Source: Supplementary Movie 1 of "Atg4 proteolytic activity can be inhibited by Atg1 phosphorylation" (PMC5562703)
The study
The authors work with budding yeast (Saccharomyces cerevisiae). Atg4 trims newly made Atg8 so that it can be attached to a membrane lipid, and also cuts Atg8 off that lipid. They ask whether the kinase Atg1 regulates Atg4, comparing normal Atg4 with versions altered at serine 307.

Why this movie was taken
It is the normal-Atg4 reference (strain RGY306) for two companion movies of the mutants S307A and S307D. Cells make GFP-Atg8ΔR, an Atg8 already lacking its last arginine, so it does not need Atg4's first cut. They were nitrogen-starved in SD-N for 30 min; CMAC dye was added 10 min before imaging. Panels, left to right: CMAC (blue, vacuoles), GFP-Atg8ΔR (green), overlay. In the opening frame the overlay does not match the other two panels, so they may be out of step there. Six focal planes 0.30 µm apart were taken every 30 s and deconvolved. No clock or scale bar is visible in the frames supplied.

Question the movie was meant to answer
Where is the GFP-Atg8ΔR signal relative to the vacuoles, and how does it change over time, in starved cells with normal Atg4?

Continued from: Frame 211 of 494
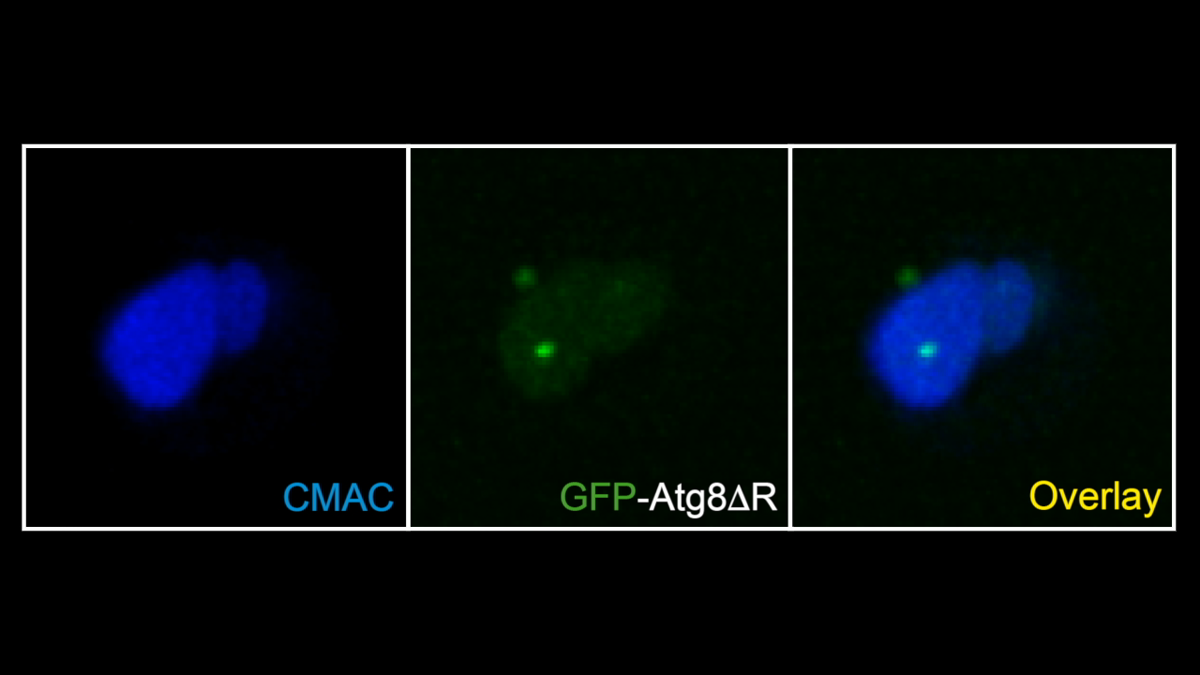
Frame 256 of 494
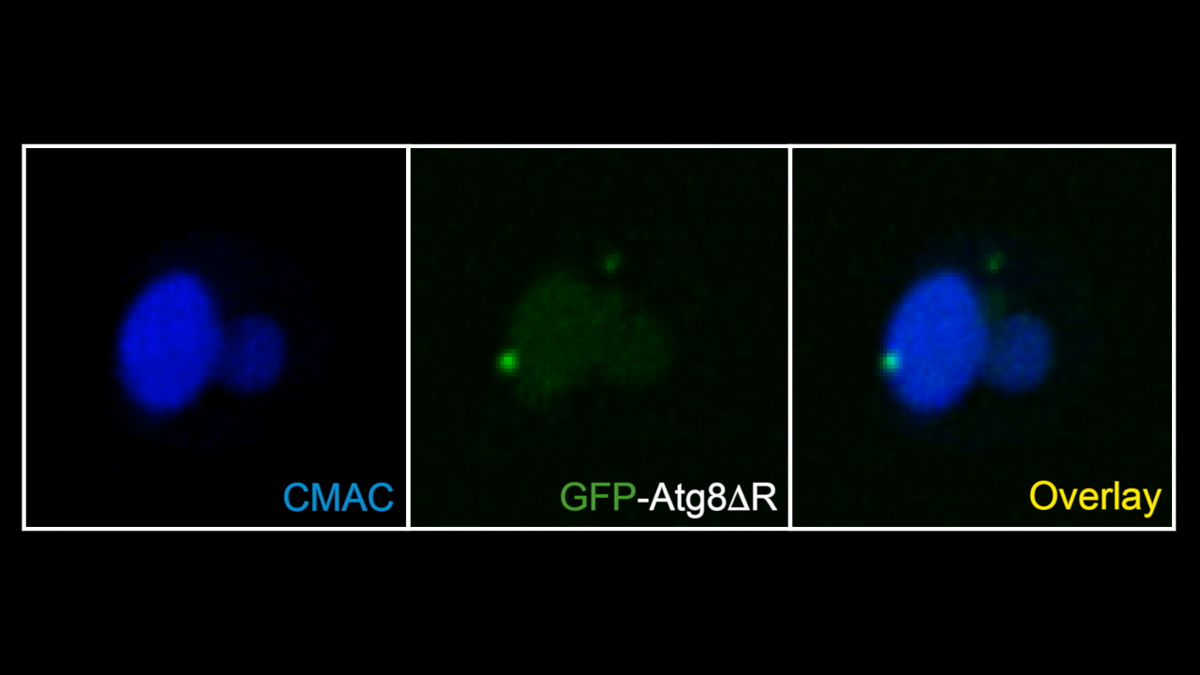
The main Atg8-bearing structure most likely remains docked on the vacuole's outer surface, because it has come back to the rim a second time. The intense GFP-Atg8ΔR punctum first appeared near the tip of the CMAC-stained main vacuole, briefly broadened there, and now straddles its edge. If it is the same structure, an autophagic body free in the lumen becomes a poor explanation for its deep position earlier; the vacuole probably turned beneath it. Its signal rose by about half during this passage and then partly fell back while lumenal GFP stayed level, so it suffered no net stripping by Atg4; renewed lipidation or better focus could explain the rise.

The dimmer structures cannot be followed as one. A faint spot outside the main vacuole and a second beside the cleft with the smaller lobe were present together; half a minute later a dim spot lay nearly half a cell width away, on the smaller lobe's side and clear of the CMAC-stained rim. It stays there, smaller and more compact than the earlier round form, which weakens my reading of an expanded phagophore or autophagosome. It may be either faint spot relocated or a third structure.

The smaller lobe swung around the main one, with lower CMAC throughout. Diffuse lumenal GFP has not clearly risen, so delivery remains undemonstrated.

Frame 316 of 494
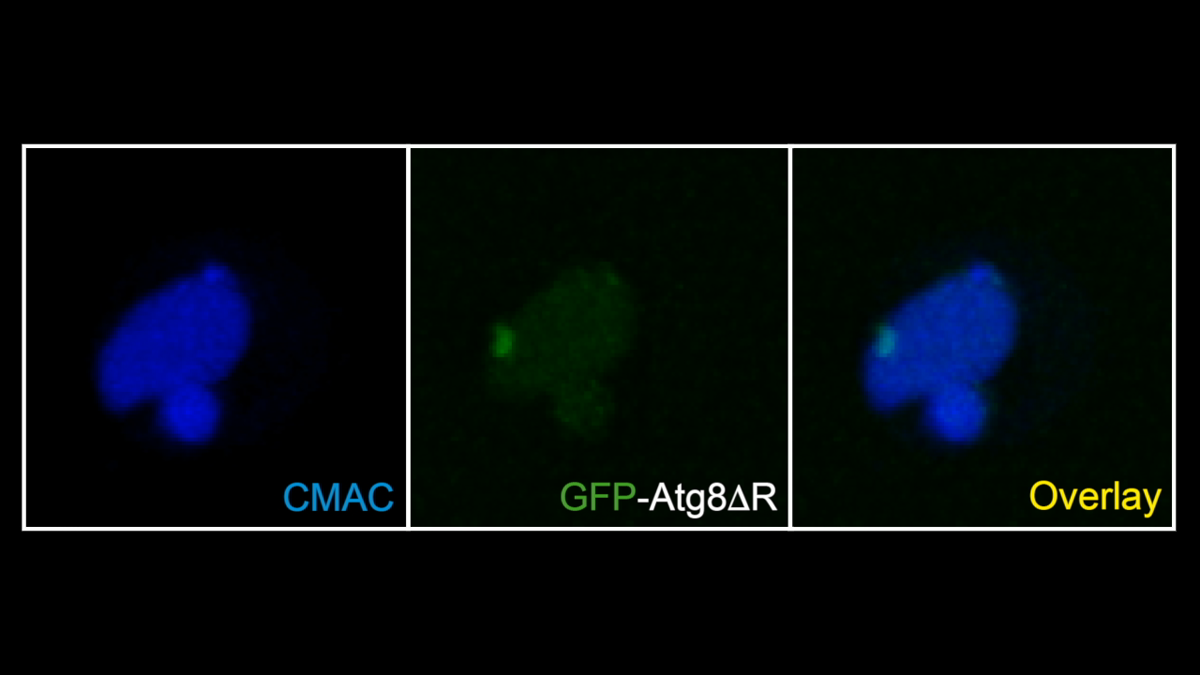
The main Atg8-bearing structure has spread out without gaining Atg8, probably as a larger, cup-shaped phagophore, or a closed autophagosome seen at an angle. After staying compact on the vacuole rim, the GFP-Atg8ΔR punctum weakened, then became elongated with a dimmer centre, open to one side. Its peak has fallen by almost half while the area it covers has about doubled, so most of the dimming is spreading. Its total also fell by roughly a third, more than the lumenal GFP did, so some release by Atg4 or loss of focus is likely on top of bleaching; two close spots remain possible. It now overlaps the CMAC-stained margin, but lumenal GFP has not risen, so this is not evidence of delivery.

The dimmer outlying structure faded early. A small CMAC-positive body then appeared near its old site, and one like it later sat against the main vacuole; this could be a vacuolar fragment docking, but its link to the lost Atg8 signal is unproven.

The smaller lobe changed sides and now holds slightly more CMAC than the main vacuole, by content mixing or a different lobe coming into view. Its GFP has not risen equally, which again argues against bleed-through as the main source.

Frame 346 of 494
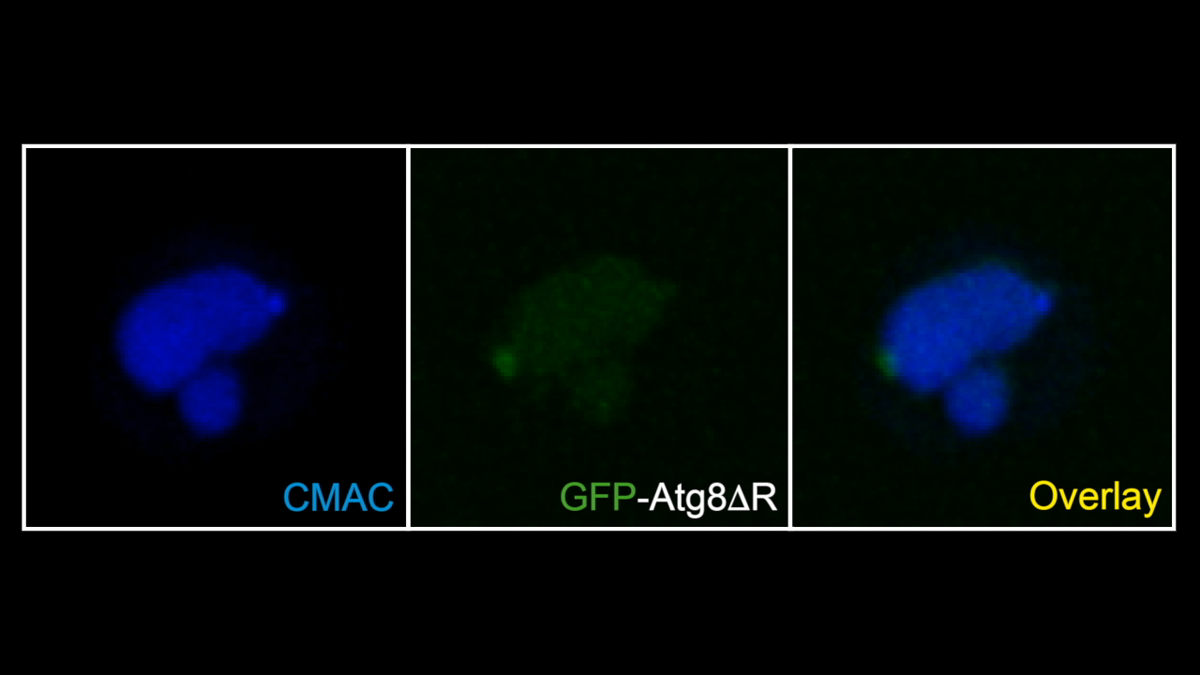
The cell is now losing Atg8 signal from its remaining rim structure without visible delivery into the vacuole. The GFP-Atg8ΔR structure first became a compact spot straddling the rim of the CMAC-stained main vacuole, then a dimmer, roughly round one mostly outside it. It faded relative to lumenal GFP, which changed little, so uniform bleaching is an incomplete explanation. Atg4 removing Atg8 from the outer face of a completing autophagosome would fit, but so would drift out of the imaged planes.

The elongated, open-sided form did not last, so my earlier case for growth into a cup-shaped phagophore is weaker; closure, tilt or two spots overlapping could explain the rounding.

The small CMAC-rich body stayed at the opposite tip as the main vacuole turned and reshaped, suggesting attachment. It carries no clear GFP-Atg8ΔR punctum, so it is more likely a vacuolar fragment or protrusion than an autophagosome.

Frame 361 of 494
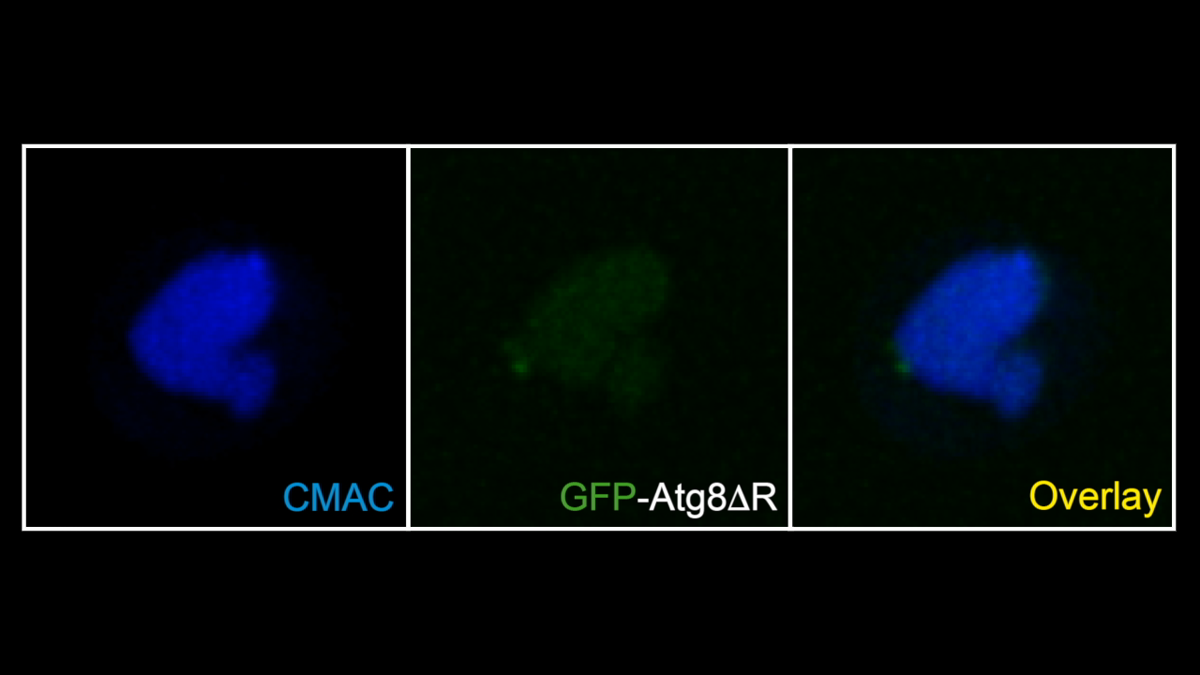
The cell still holds its last distinct Atg8-bearing structure just outside the vacuole, and the Atg8 there is now sparse and uneven. The rounded GFP-Atg8ΔR spot has resolved into a small brighter point and a fainter neighbour along the same stretch of the main vacuole's rim. These could be two edges of one cup-shaped or ring-like membrane seen at an angle, leftover patches after partial Atg8 release by Atg4, or two separate structures. At this signal level, noise and focus limit the distinction. Neither point has moved into the CMAC-stained lumen, and diffuse lumenal GFP has not risen, so delivery still has no support.

The vacuole has turned or reshaped, and its smaller lobe now presses broadly against the main one. A dimmer seam remains, so contact or overlap is more likely than completed fusion. The CMAC-rich body stayed with the main vacuole's tip, strengthening the case that it is attached.

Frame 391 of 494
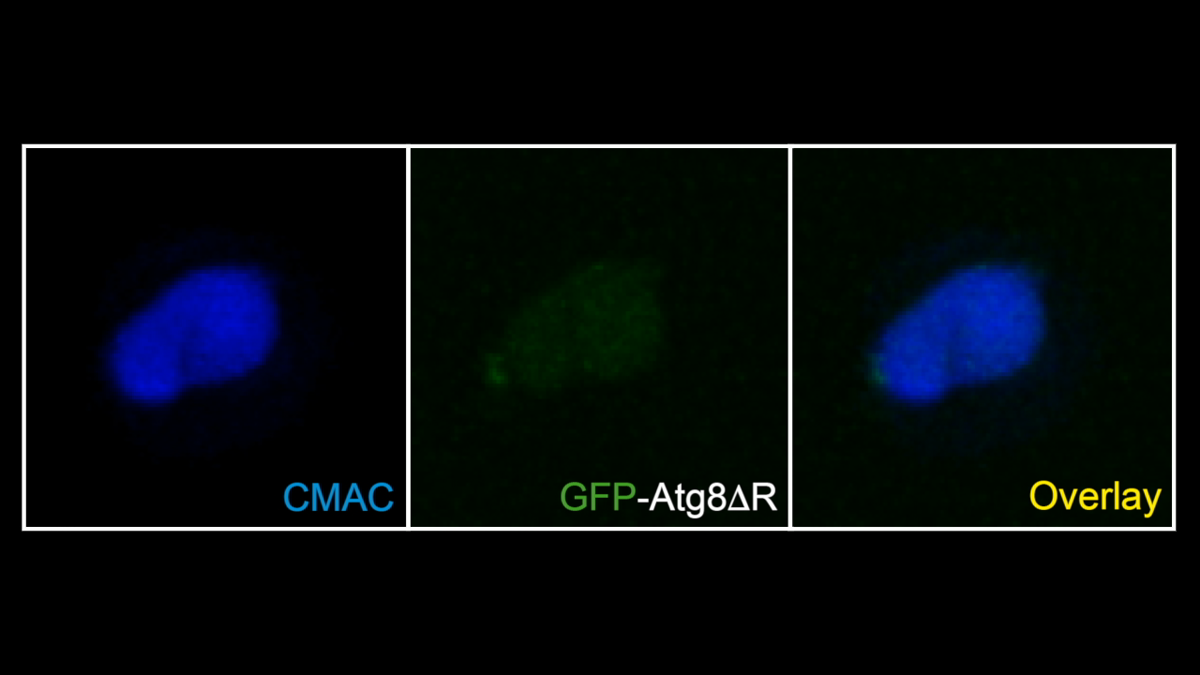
The cell keeps its remaining Atg8-bearing structure docked at the same end of the vacuole, and neither Atg4 nor fusion has emptied it. The two uneven GFP-Atg8ΔR points first drew into one compact, slightly brighter spot just outside the CMAC-stained rim, then became a dim, patchy signal partly overlapping it. This reversal suits one small cup or ring changing tilt or focus better than steady stripping by Atg4, so my earlier reading of ongoing Atg8 loss is weaker. Two neighbouring structures remain possible, and lumenal GFP has not risen to indicate delivery.

The vacuole's smaller lobe first swung clear of the main one, confirming that their broad contact was not fusion. Two lobes now overlap along a dim seam, probably after further turning. The CMAC-rich body briefly projected from the main vacuole's tip with only faint GFP, supporting an attached protrusion or docked fragment; it is now no longer distinct, through merging or loss of focus.

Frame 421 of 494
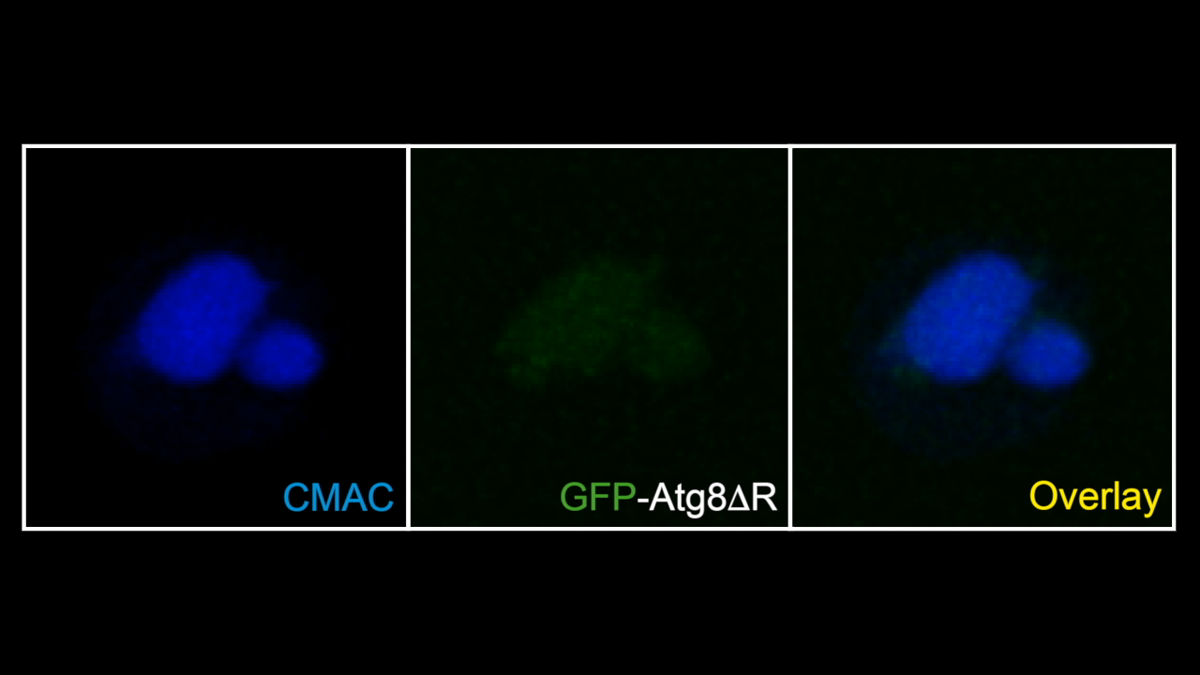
The cell has nearly lost its last concentrated Atg8 site, still without visible delivery into the vacuole. The GFP-Atg8ΔR spot first faded to a slight bulge at the rim of the CMAC-stained main vacuole; now a weak cluster of specks lies just outside the same end. It has dimmed more than the lumenal GFP, so uniform bleaching alone is a poor explanation. Atg4 releasing outer-face Atg8 would fit, but this site has dimmed and recovered before, so tilt or focus remains open. Lumenal GFP has not risen to favour fusion.

Diffuse GFP beside these specks extends past the strongly stained vacuole into a zone with only a CMAC haze. This may be a low-CMAC or out-of-plane lobe, and the mismatch again argues against dye bleed-through.

The vacuole's overlapping lobes have separated into a large and a small round one, so the seam did not mark completed fusion. The CMAC-rich body reappeared on the main vacuole's flank, then shrank to a point, ruling out permanent merging before then.

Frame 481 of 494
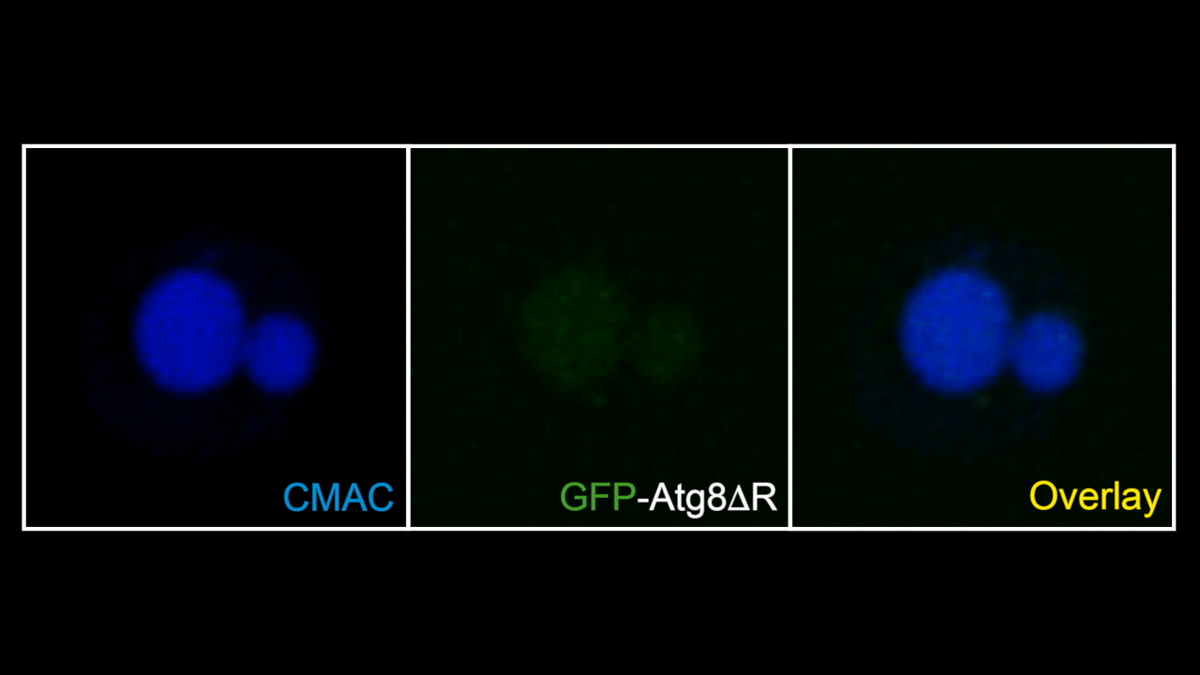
The cell now has almost no concentrated Atg8 left, and no strong new assembly site has replaced the one it lost. The GFP-Atg8ΔR cluster briefly tightened into a small spot outside the CMAC-stained rim, then broke into faint specks. A weak spot later appeared farther around the main vacuole and is now barely above background. It could be the same structure sliding along the rim, or a separate small one.

These brief recoveries argue against one smooth stripping step, although the overall decline still fits Atg4 release from the membrane. Lumenal GFP is essentially level over these two minutes, so bleaching explains little of this last loss and delivery remains undemonstrated; the little Atg8 left at the site would add too little to the lumen to be noticed. Specks over the smaller lobe are too faint to call autophagic bodies.

The main vacuole has rounded and the smaller lobe stays distinct, so they have not fused. Diffuse GFP now matches both lobes, so its earlier extension beyond strong CMAC is weaker evidence against bleed-through than I suggested.

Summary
During nitrogen starvation, yeast builds autophagosomes beside the vacuole. Atg8 marks the growing membrane; Atg4 can cut it from the outer face, while inner-face Atg8 enters the vacuole with the cargo. No clock is visible, but the picture changes only every 15 frames, giving 33 time points of 30 s, or 16 min.

One intense GFP-Atg8ΔR structure dominated the first 5 min. Its total signal nearly doubled by frame 91 (3 min), fell to about half of that peak by frame 121 (4 min) and to about a third by frame 151 (5 min), when a dim round structure beside it held roughly the last share lost. Its core was saturated, so the true swing was probably larger. A fainter structure appeared at frame 76, and several smaller ones were present by frames 181–196 (6–6.5 min). Spots inside the vacuole outline at frames 121 and 196–211 were followed by spots at the rim, making surface docking more likely than free autophagic bodies. The remaining structure spread out by frame 316 (10.5 min), was dim at 346, fluctuated, and had nearly vanished by 481 (16 min). The vacuole repeatedly reshaped or turned, ending as two round lobes. Identities between frames were often uncertain.

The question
The movie answers the question partly. Concentrated GFP-Atg8ΔR sits mainly at the vacuole's margin (frames 1, 106 and 346), with weaker GFP inside the CMAC-stained lumen. Puncta overlap the lumen at frame 196, but the view cannot separate inside from above or below. The main site gains Atg8 for about 3 min, then loses half in 1 min while lumenal GFP stays level, so bleaching does not explain that loss. This suits accumulation followed by release with normal Atg4, but turning, focus, splitting or fusion could contribute, and no clear rise in lumenal GFP demonstrates delivery. In other starved yeast, an Atg8 punctum grows into a ring that disappears on fusion with the vacuole (PMC10148235); no such ring was followed to its end here. The opening overlay is identical to the final time point, so it belongs to the movie's end. In the S307A companion cell a similarly bright punctum also faded, over about 6 min, and spots later returned. One cell of each therefore cannot test serine 307.

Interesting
The Atg8 structure changes position along the vacuole while seeming to stay docked. Vac8 is known to anchor the assembly site to the vacuole throughout autophagosome formation, through Atg13 (PMC6899017). This tether may slide or re-form, or the vacuole may turn beneath it. I am moderately sure of relative movement, less sure of its mechanism. Tracking Atg8 with a vacuole-membrane marker and Atg17 or Vac8 in full volumes would test this.

Diffuse lumenal GFP falls to under a third through the movie, fastest in the first 3 min, while CMAC stays broadly level after the first time point. That first CMAC image is dim and blurred, as it is in the S307A movie, so it does not show the dye still loading. Vacuoles in the S307A movie have similar displayed CMAC but almost no lumenal GFP. Both facts argue against dye bleed-through and suggest GFP from earlier deliveries that is bleached, quenched or slowly degraded. I am fairly sure about bleed-through, provided display scaling was similar, and unsure of the cause of the fall. CMAC-only cells, varied exposure and cells lacking Pep4 would separate these causes.

Vacuolar lobes repeatedly touch or overlap, sometimes with unequal CMAC, yet finish separate; a small CMAC-rich body comes and goes. Starved vacuoles may remain distinct compartments with limited mixing. I am fairly sure two lobes are present at the end, but unsure they are unconnected throughout. Photobleaching one lobe's dye, with a membrane marker, would test continuity.

